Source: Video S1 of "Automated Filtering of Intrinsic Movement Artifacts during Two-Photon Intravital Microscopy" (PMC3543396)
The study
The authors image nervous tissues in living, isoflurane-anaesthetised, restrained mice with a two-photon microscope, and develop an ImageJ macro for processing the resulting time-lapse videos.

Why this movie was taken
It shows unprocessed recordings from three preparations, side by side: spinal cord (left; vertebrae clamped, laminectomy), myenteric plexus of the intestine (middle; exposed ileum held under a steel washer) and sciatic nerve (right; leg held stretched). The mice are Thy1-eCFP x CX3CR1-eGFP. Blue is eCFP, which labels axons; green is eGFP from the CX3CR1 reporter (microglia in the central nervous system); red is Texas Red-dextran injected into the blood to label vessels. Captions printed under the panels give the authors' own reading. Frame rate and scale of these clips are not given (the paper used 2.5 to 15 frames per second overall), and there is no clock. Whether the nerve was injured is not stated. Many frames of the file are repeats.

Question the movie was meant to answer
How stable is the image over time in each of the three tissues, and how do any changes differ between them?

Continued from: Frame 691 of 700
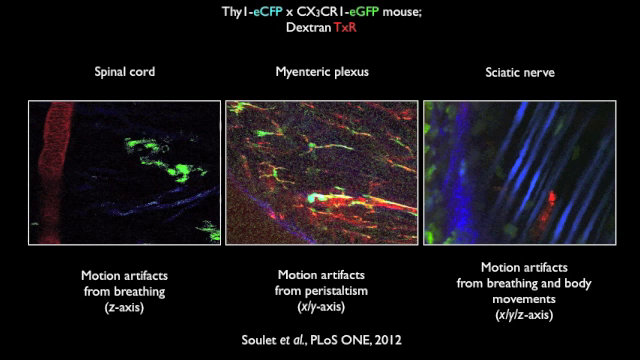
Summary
The movie tests how body movement reaches tissue held still in living mice. The cord, probably lifted by breathing, left the optical section 24 times at nearly even intervals, about 8 images apart. Axons, microglia and vessel came and went in recurring combinations (frames 23, 43, 105, 221, 413, 445), as expected for different slices of unchanged cells, not remodelling. After each lift it usually returned fast, then crept through nearby depths (291, 325, 547).

The stretched nerve swung sideways 31 times, about 5 images apart, bending eCFP axons and shearing eGFP cells, then straightened (23, 87, 191, 445). Comparing frames 1 and 537 shows that slow drift accumulated under this quick recoil: the collagen-like band ends displaced, and fewer eGFP cells are in focus.

The gut was quiet between several uneven jumps across its cells' shared axis, the largest by 135 and 269. Cells near the tissue border moved most, then recoiled by about half or more. Slides along that axis (43, 301) and incomplete recoil left the sheet about a sixth of the field height from its start. The gut image is held after about 455 and the nerve image after about 537.

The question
Mostly answered in kind, not in absolute size. None of the tissues is fully stable. The cord loses and regains whole structures with little sideways displacement, so depth motion dominates (43, 105, 445). The gut is steadiest from image to image but deforms, partly recoils and drifts in plane (139, 269, 301). The nerve is still between abrupt lateral swings, with some depth change (191, 445, 489).

The even rhythm strongly favours breathing in cord and nerve. At the paper's 2.5 to 15 frames per second the intervals would mean roughly 18 to 110 lifts and 30 to 185 pulls per minute, if no images were skipped. Both ranges include the 75 to 97 breaths per minute reported under isoflurane (PMC4858227), but there is no respiratory trace. The gut's uneven jump and recoil fit local muscle contraction, but no travelling wave shows peristalsis. Missing scale and clock prevent comparing amplitude or rate.

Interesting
1. Small eGFP cells repeatedly step toward the gut's brightest cell along one path among fixed neighbours (27, 39 to 53, 249 to 259, 327 to 339, 437 to 447), by roughly a cell diameter per image. Another held its place, then left the field (71 to 77). They are probably CX3CR1-positive monocytes moving in a vessel; a focus change would not carry them along a path. At the paper's frame rates they would be much faster than patrolling monocytes, which crawl at about 9 to 17 µm per minute in small vessels (PMC5742122), so rolling is likelier. Confidence is moderate. A vessel-wall label, a monocyte marker and selectin blockade would test it.

2. The cord's quick return followed by slow creep could reflect the shape of the breathing cycle, pulsing of fluid or blood, or viscoelastic recovery. I am fairly confident of the sequence, not of the cause. Recording respiration and ECG, then briefly pausing ventilation, would separate these.

3. Rounded eGFP cells cluster beside the nerve's collagen-like band, clearest in frame 1. They could be resident macrophages, which other work finds in uninjured nerve (PMC11611839), or cells recruited by surgery or stretch. Confidence is low, and their later dimming is probably drift, since several brighten again near 267. Compare unstretched and stretched nerves over hours, with CCR2 and macrophage markers; check the band by second-harmonic imaging.

